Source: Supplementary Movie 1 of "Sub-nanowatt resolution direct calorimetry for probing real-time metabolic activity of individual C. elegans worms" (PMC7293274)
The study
The authors built a calorimeter that holds one living C. elegans in a thin glass capillary under vacuum-insulated, temperature-controlled shields, and records its heat output while a microscope films it.

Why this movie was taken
It is a representative one-hour recording of one wild-type worm (label: day 1), unrestrained in S-basal buffer at 25 °C with slow flow (100 nl/min). Top: camera view, 10x, epi-illumination, no fluorescent marker. The tube is 250 µm wide outside with 50 µm walls, partly gold-coated; a borosilicate rod inside acts as a stopper (not labelled here). Middle (blue): activity factor, from differences between successive images, scaled 0 (rest) to 1 (this worm's maximum). Bottom (red): temperature rise (mK, left) and heat production (nW, right); sensor time constant about 100 s. Images were taken every second; 1 s of video is about 1 min. The clock runs 00:00:00 to 00:59:53. No scale bar.

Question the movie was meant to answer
How do the worm's movement and its heat output vary over an hour, and is there any relation between them?

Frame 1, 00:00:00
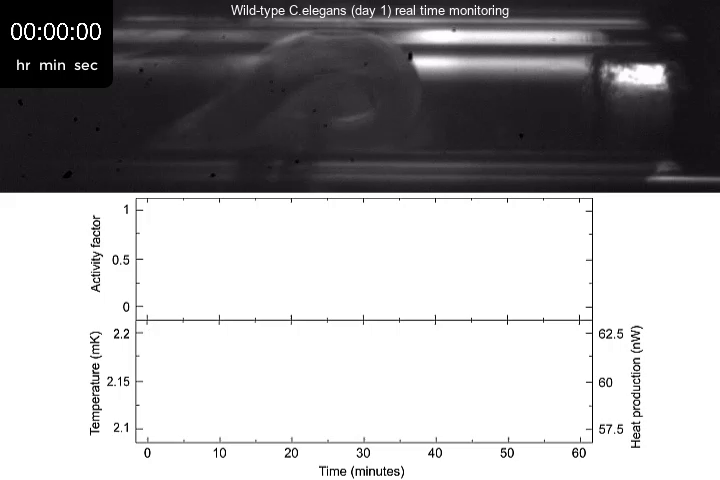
A single wild-type worm, probably a first-day adult, is being treated as a whole metabolic engine. Its gut, germline, neurons, pharynx and body-wall muscle all break down fuel, mostly in mitochondria, and nearly all the energy released ends up as heat. Movement comes from four strips of body-wall muscle: motor neurons contract one side while relaxing the other, and the bends travel along the body. S-basal contains no bacteria, so the worm is presumably living on stored fat and glycogen, while the slow flow renews its oxygen.

The experiment asks how much of the heat follows this muscle work and how much is the steady cost of ion pumping, protein turnover and egg production. The heat axis spans only about 57–63 nW, so the expected fluctuations are small beside the total, and the roughly 100 s sensor lag will smooth out brief bursts.

At the start the worm is folded into a tight hook, its body doubled back within the roughly 150 µm bore, seen by light scattered from its tissues. The bend shows a flexible body with room to turn, but one still cannot separate active thrashing from a resting curl. Both traces are still empty, and head and tail cannot be told apart reliably.

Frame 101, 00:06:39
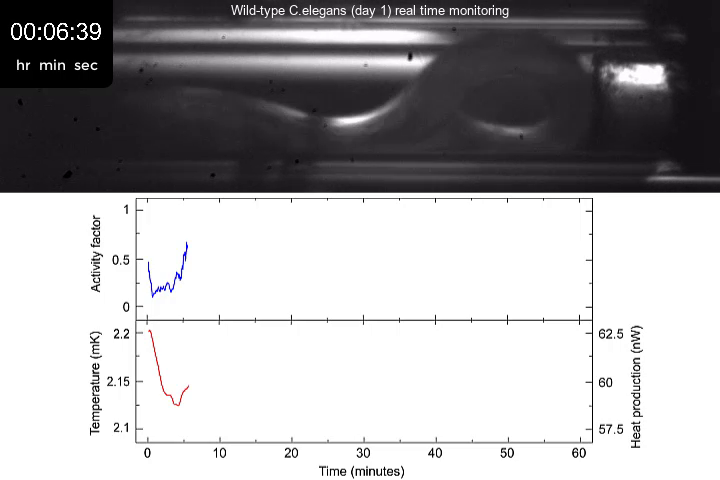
The worm passes from moderate activity into a quiet bout and then starts moving vigorously again. Activity starts near 0.5, so the opening hook was probably part of active bending. It drops to about 0.1 within a minute and stays near 0.2 while the body lies extended toward the stopper, shifting only slightly. The worm then coils and bends deeply as activity climbs to about 0.65. In other work, swimming worms alternate between active and quiescent bouts, probably through changing drive from the motor circuit to the body-wall muscle.

Heat falls from about 62.5 to 59 nW and turns upward only after activity begins to recover, a delay fitting the sensor lag. Less cross-bridge cycling and calcium pumping would lower ATP turnover, and so heat. Yet the drop is only about 6%, so most heat probably comes from maintenance work. One dip cannot prove the link: initial settling or the worm's changed position could contribute.

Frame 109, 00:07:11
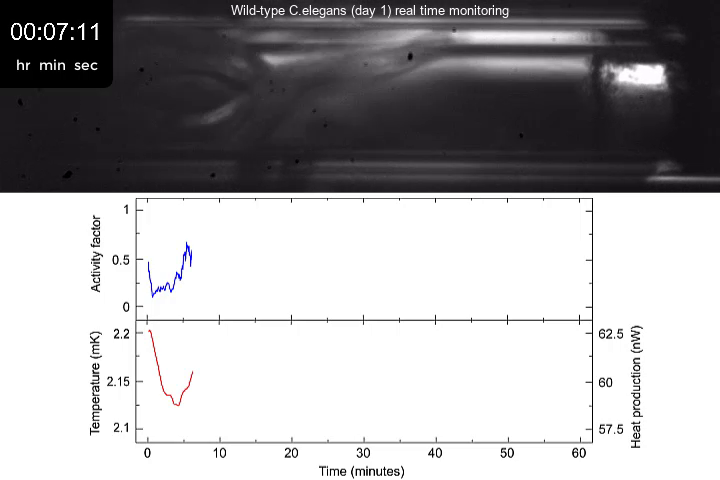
The worm stays in its active bout and keeps remodelling its whole posture. Within about 16 s the coil beside the stopper opens into an elongated body arched against the wall. About 16 s later the body is bent back on itself farther from the stopper, leaving the space beside it largely clear. The body-wall muscles are probably still switching between contraction and relaxation on opposite sides, though frames this far apart cannot resolve individual bends, which in free-swimming worms repeat at roughly 1–2 Hz.

The curves drawn so far end near 6 min, so they report the swimming just before the coil opened: activity dips from its 0.65 peak to about 0.45 and recovers to nearly 0.6, while heat climbs from about 59.7 to 60.4 nW. That fits the lagging sensor still registering the sustained rise in muscle work, but the changing posture and position remain an alternative. Heat is still below its starting value although activity is at least as high, which argues against an instantaneous, fixed relation.

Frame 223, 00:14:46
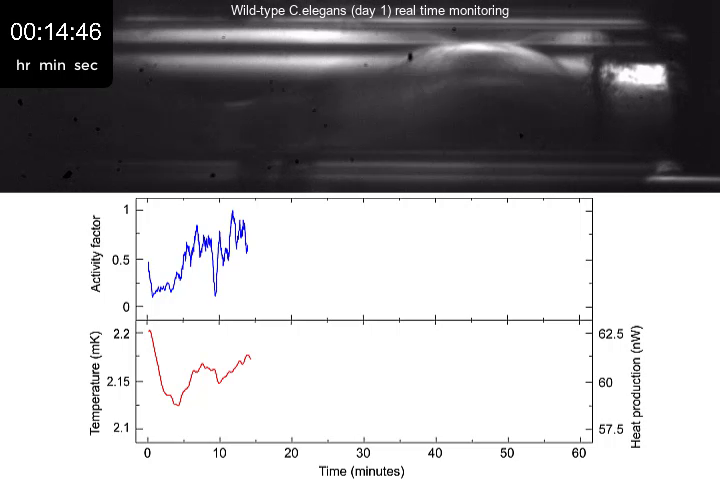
The worm sustains its active bout, broken by one brief pause, and its heat output follows both. Activity stays mostly at 0.5–0.85, plunges to about 0.1 near 9.3 min, rebounds to 0.8 within a minute and reaches the worm's maximum near 12 min. During the pause its body holds much the same long arch, with a tapered end near the stopper; it then forms a hairpin and new bends, so the neuromuscular system resumes large bends readily. Such a quick recovery suggests a brief interruption of the rhythmic motor pattern rather than muscle exhaustion.

Heat reaches about 61 nW, slips to 60 roughly half a minute after the pause, then climbs to about 61.4 nW. This second lagged dip strengthens the muscle-work link and cannot be initial settling, although posture and position still change too. The pause is shorter than the sensor's response time, so its true metabolic drop was probably larger than the recorded 1 nW. Yet peak movement still brings less heat than at the start, so the opening value probably included settling or earlier exertion.

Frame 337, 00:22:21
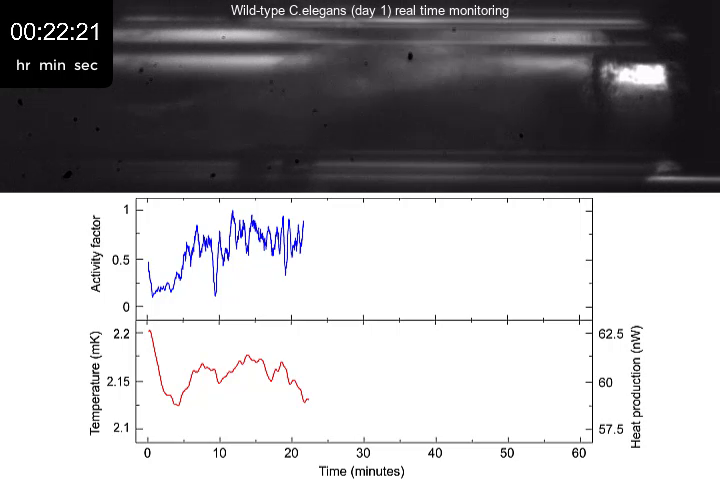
The worm keeps its body-wall muscles working hard, yet its heat output falls, so the two come apart. Activity stays mostly at 0.55–0.95 as the worm arches, loops near the stopper, moves largely away and returns; near 19 min it drops briefly to about 0.35 and rebounds to 0.9. Heat dips to 60 nW near 17 min without a comparable pause, recovers to 61, then slides to about 59, almost the level of the first quiet bout. Sensor lag cannot explain a fall lasting minutes beyond the pause, so my earlier case for a muscle-work link is weakened.

Image change measures displacement rather than ATP use, so bending may have become cheaper, or another tissue's metabolism may have fallen. The worm's distance from the sensor or baseline drift could also contribute.

At 21 min a thin, whip-like end, probably the tail, points toward the stopper; the mottled tissue ahead of it is probably granule-rich intestine.

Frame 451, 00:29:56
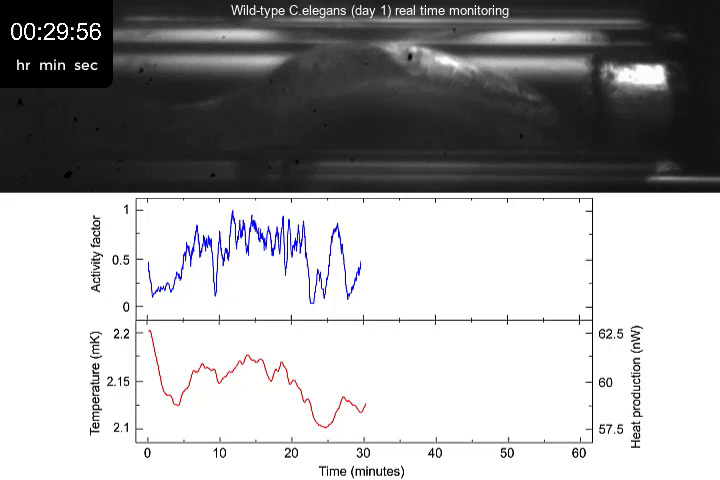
The worm switches from sustained swimming to alternating quiet and active bouts, and its heat output again follows with a lag. Activity collapses from about 0.9 to nearly zero by 22.5 min as the worm withdraws and holds one pose with only a tapered end and a short stretch of body in view, so movement beyond could go uncounted. From 23:33 another stretch of body glides past that end and reaches toward the stopper, a slow advance with activity near 0.4. Vigorous bending returns to about 0.85 near 26 min. By 27:40 the worm holds a shallow arch, yet it keeps creeping and activity climbs from 0.1 to 0.3, so this is a lull rather than full rest, before it bends more strongly again. The fast rebounds argue against exhausted muscle; the rhythmic motor pattern is probably stopping and restarting.

Heat bottoms at about 57.7 nW near 24.5 min, rises to 59.2 and dips to 58.4, trailing movement by roughly one to two minutes. This restores support for a muscle-work link weakened earlier, but only over minutes: the new heat peak barely matches the first quiet bout, so a slower decline in metabolism, or baseline drift, probably lies underneath.

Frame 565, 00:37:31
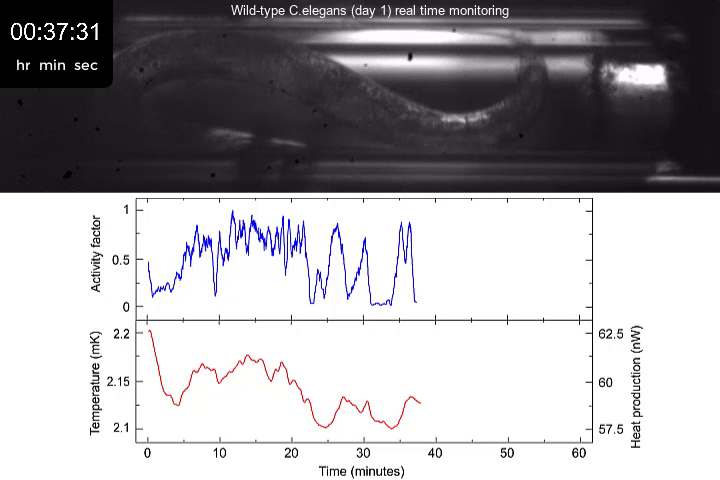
The worm takes its longest near-complete rest yet, about three minutes, then swims hard and abruptly stops again. Activity falls from 0.7 to nearly zero by 31 min, rises to about 0.9 by 35 min, dips, peaks again and collapses near 37 min. During the rest the body keeps a similar shallow wave at 31:08 and 32:28 but has shifted by 33:48, so slow movement or drift continues. Rest need not mean silent muscle: other work on worms in liquid ties quiescence to high cholinergic signalling, with body-wall muscles uniformly contracted (PMC2834598). Strong peaks straight after rest would fit rhythmic alternation being suspended and then released. At 37:31 the worm is deeply bent, so quiescence may not require an extended pose.

Heat drops from 59 to 57.6 nW and returns to 59.2, following within about a minute. This rest outlasts the sensor's time constant, so 57.6 nW better approximates resting metabolism. The swim lasts only about two minutes, too short for the full rise to register, so its cost is probably more than the recorded 3%; allowing for a 100 s lag suggests about 60 nW, or 4–5%. The floor and peaks match those of the previous cycle, so the slow decline has apparently levelled off. Altered position remains a possible contributor.

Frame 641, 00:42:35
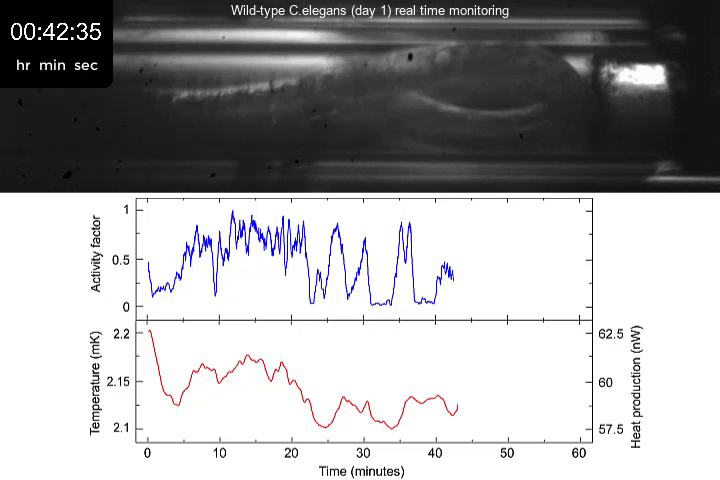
The worm rests for about three minutes, but this time its heat output does not fall, breaking the pattern of the last two cycles. Activity stays near 0.05 from about 37 to 40 min while heat holds at about 59 nW. The rest is not quite still: the deep bend slowly flattens and the body creeps toward the stopper, more movement than in the previous rest. If its muscles are tonically contracted, as reported for quiescence in liquid (PMC2834598), a slow shift in the balance between the two sides could straighten it, though passive recoil or flow could help. The worm then resumes bending at only 0.3–0.45 and curls up near the stopper. Heat drops to about 58.3 nW as movement returns, then starts upward.

A sensor lag of about 100 s cannot explain three flat minutes. Recovery after the hard swim, sustained muscle tone or another tissue's work may have kept metabolism high. Posture is an alternative: a second stretch of the folded body stays in view throughout the rest, and heat falls only after the worm unfolds near 40.5 min, so more of its tissue may have lain close to the sensor. My earlier resting value of 57.6 nW therefore looks too firm: two rests of similar length differ by about 1.5 nW.

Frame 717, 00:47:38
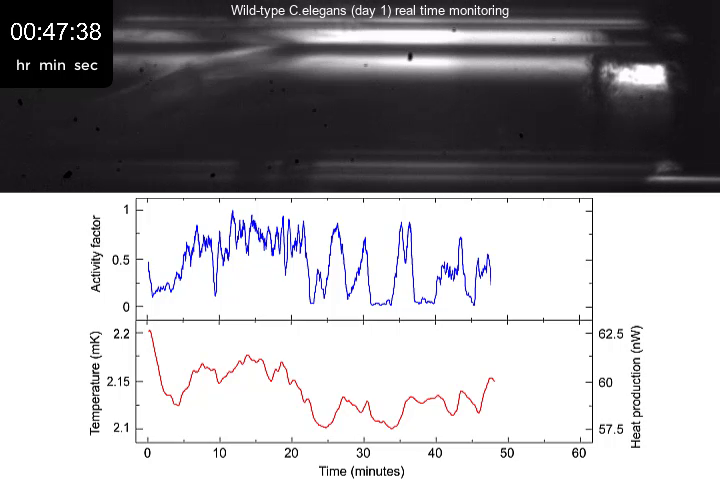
The worm swims, rests briefly and swims again, while its heat output rises and falls with it but ends higher than its recorded movement predicts. Activity peaks near 0.7 at 43.3 min, falls almost to zero by 45.1 min as the body lies extended, then recovers to 0.3–0.55 as it hooks back on itself, holds hairpins near the stopper and bends again. The rhythmic motor pattern is probably pausing and returning.

Heat peaks at about 59.5 nW almost together with activity, drops to 58.4, then climbs to about 60.2, its highest since about 20 min. Bouts with activity near 0.9 gave only 59.2 nW, so displacement alone cannot set the heat. Most of the worm leaves the view only around 47:38, after nearly all of this climb, so uncounted bending there cannot explain it. The climb instead spans the time when the body is doubled back beside the stopper and then arches and extends there. Forceful bends that cause little displacement, more tissue lying near the sensor, or another tissue's metabolism could each raise the reading.

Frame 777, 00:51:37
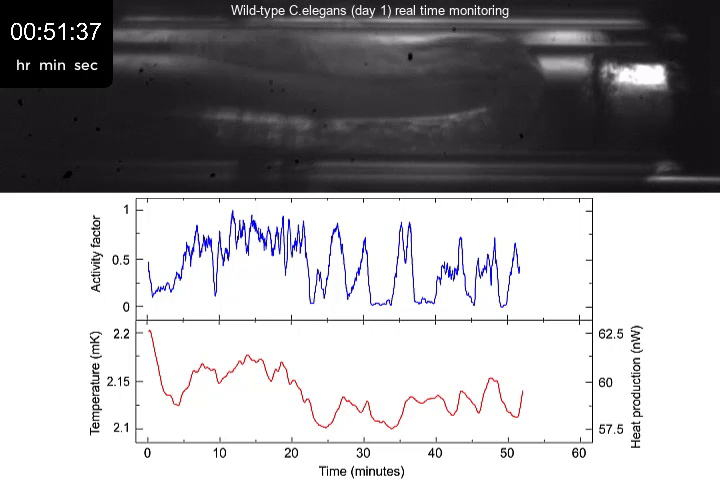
The worm finishes a hard bout, rests for about a minute and swims again, and its heat output makes a matching fall and rise. Activity peaks near 0.7 at 48 min and drops to zero at 49. The part of the body still in view holds one curve, creeping slightly toward the stopper, so rhythmic bending has probably paused, though most of the worm is hidden and movement there would go uncounted. By 50:18 it is arching back into view, bends the opposite way, then folds into a hairpin whose bend faces the stopper as activity reaches 0.65 and eases to 0.4.

Heat falls from about 60.2 to 58.2 nW, starting almost as movement stops, but turns up only about a minute and a half after it resumes. This short rest brings a larger drop than the three-minute rest at 37–40 min, so rest length alone cannot predict heat; recovery work or another tissue's metabolism probably contributes. Heat also falls while the worm is mostly out of view, so being out there does not by itself explain the earlier high reading. The final climb, over 1 nW in under a minute, may combine muscle work with the body's return toward the stopper, since it comes as the folded body packs in there.

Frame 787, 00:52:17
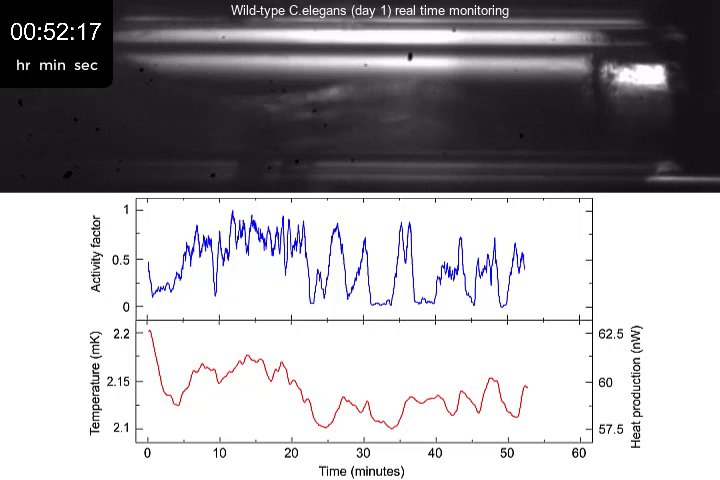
The worm stays in its active bout, opening a hairpin into an arch and then backing or swimming away from the stopper. It lies doubled back beside the stopper until 51:45, has opened into a single arch against one side of the bore by 51:53, and has largely withdrawn by 52:17, leaving only a dim, blurred stretch of body, probably at another depth. Body-wall muscles are therefore probably still contracting and relaxing in turn. Activity recovers from about 0.4 to 0.55 before slipping to 0.4, though that last dip may partly reflect a body harder to image.

Heat gains about 0.5 nW more and levels off near 59.8 nW, despite continued movement. A sensor with a 100 s response should keep rising under a sustained extra load, so such a quick plateau means that the heat reaching it dropped again, by roughly 2 nW if the lag is allowed for. Added muscle heat may have been brief, or another tissue's output may have fallen. The plateau also begins within seconds of the worm unfolding and retreating, which strengthens the case that posture or position contributed to the fast climb, although one coincidence cannot prove it.

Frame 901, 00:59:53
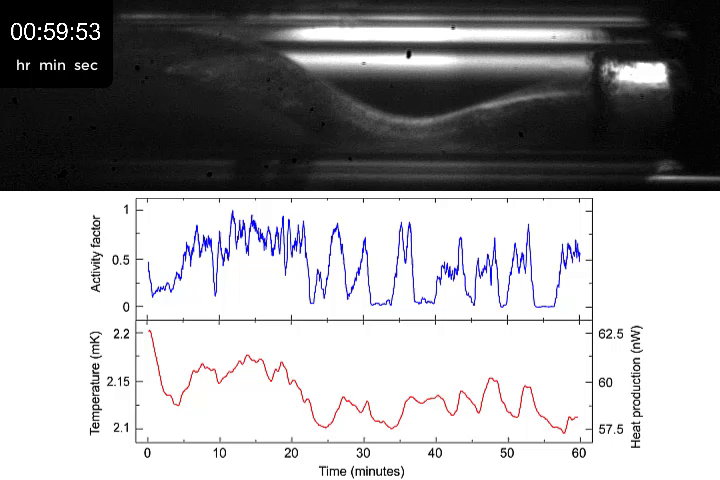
The worm makes one more strong effort, rests completely for nearly three minutes and swims again, and its heat output makes a lagged fall and partial recovery. Activity peaks near 0.85 at 53 min and is about zero from 54 to 56.3 min, while the extended body, its mottled, probably intestinal tissue in view, barely shifts. It then arches, folds into a hairpin and reopens into a wave, so rhythmic motor output has probably resumed.

Heat slides from about 59.8 to 57.4 nW, the hour's lowest, then turns upward more than a minute after movement resumes. Most of this fall occurs in an almost fixed posture, strengthening the case for reduced muscle work. One end lies against the stopper throughout the rest, so closeness alone does not raise the reading; the brief upturn, though, comes as the body folds beside the stopper near 58 min, so how much tissue lies there may still matter.

The final bout, near 0.6, reaches only about 58.2 nW. Over the hour, movement probably modulates heat by a few percent, inconsistently, above a large maintenance cost. One worm cannot exclude drift or slower metabolic changes.

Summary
The worm's tissues turn fuel, presumably stored fat and glycogen, into ATP and finally heat, and body-wall muscle adds a variable share when motor neurons drive bending. Activity is low from about 1 to 4 min while heat falls from 62.5 to 59 nW. The worm then swims almost continuously until about 22 min, pausing briefly near 9.3 min, and heat peaks near 61.4 nW around 14 min. Heat sags from about 16 min, before movement does.

From 22 min the worm alternates swimming with lulls and near-complete rests, the longest at about 31–34, 37–40 and 54–56.3 min. Heat mostly falls and recovers with these bouts, between about 57.4 and 60.2 nW, but holds near 59 nW through the 37–40 min rest. Strong bends straight after rests suggest that the rhythmic motor pattern is suspended and released rather than the muscle exhausted. In other work, resting worms in liquid have high cholinergic signalling and uniformly contracted body-wall muscle (PMC2834598), so rest here may still cost some muscle energy. Heat never drops below about 57 nW, so maintenance work probably dominates the worm's energy use.

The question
The movie answers this partly. Activity ranges from zero to the worm's maximum, while heat varies only about 9% on the nW axis, or roughly 5% after the first 22 min. The temperature axis gives about 5% for the whole hour, so the two scales do not share a zero and percentages are approximate. A loose positive relation over minutes is visible. Across the hour heat tracks activity best about a minute later (correlation about 0.66, or 0.76 from 22 to 37 min). The 14:46 traces show the early lull and brief pause each followed by a heat dip, 37:31 shows two bout cycles repeated in heat, and 59:53 shows the lowest heat after the last long rest.

The relation is inconsistent, with correlations below 0.5 at 4–22 min and 37–59 min. Heat falls during vigorous swimming at 16–22 min, holds during the 37–40 min rest, and reaches 60.2 nW near 47.5 min with only moderate recorded movement while the worm is in view. One worm, sensor lag, posture, hidden movement at times and possible drift prevent a firm causal claim.

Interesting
1. The worm changes from sustained to episodic swimming near 22 min. This could be a change of behavioural state; young adults elsewhere swim continuously for just over 90 min in buffer first (PMC5385602), but how long this worm had been in liquid is unknown. I am confident of the pattern but not its cause. Recording many worms from first immersion, with cholinergic and *egl-4* mutants, which have altered swimming rests (PMC2834598), would test it.

2. Similar rests differ in heat: about 59 nW at 37–40 min but 57.6 nW by the end of 31–34 min. Recovery after exertion, sustained muscle tone or another tissue's work could explain this. Posture could too: the warmer rest is a folded one, and several fast climbs (about 46–47, 51.5 and 58 min) come as the worm doubles back near the stopper. My confidence is low. Calibrating with a heater moved along the tube, and imaging ATP and muscle calcium during rests, would separate these.

3. Heat starts to decline minutes before swimming does. Fuel use may be shifting, or bending may be getting cheaper. My confidence is low to moderate, since drift could look the same. Empty-tube baselines, fed and fasted worms, and muscle-paralysed worms would help.

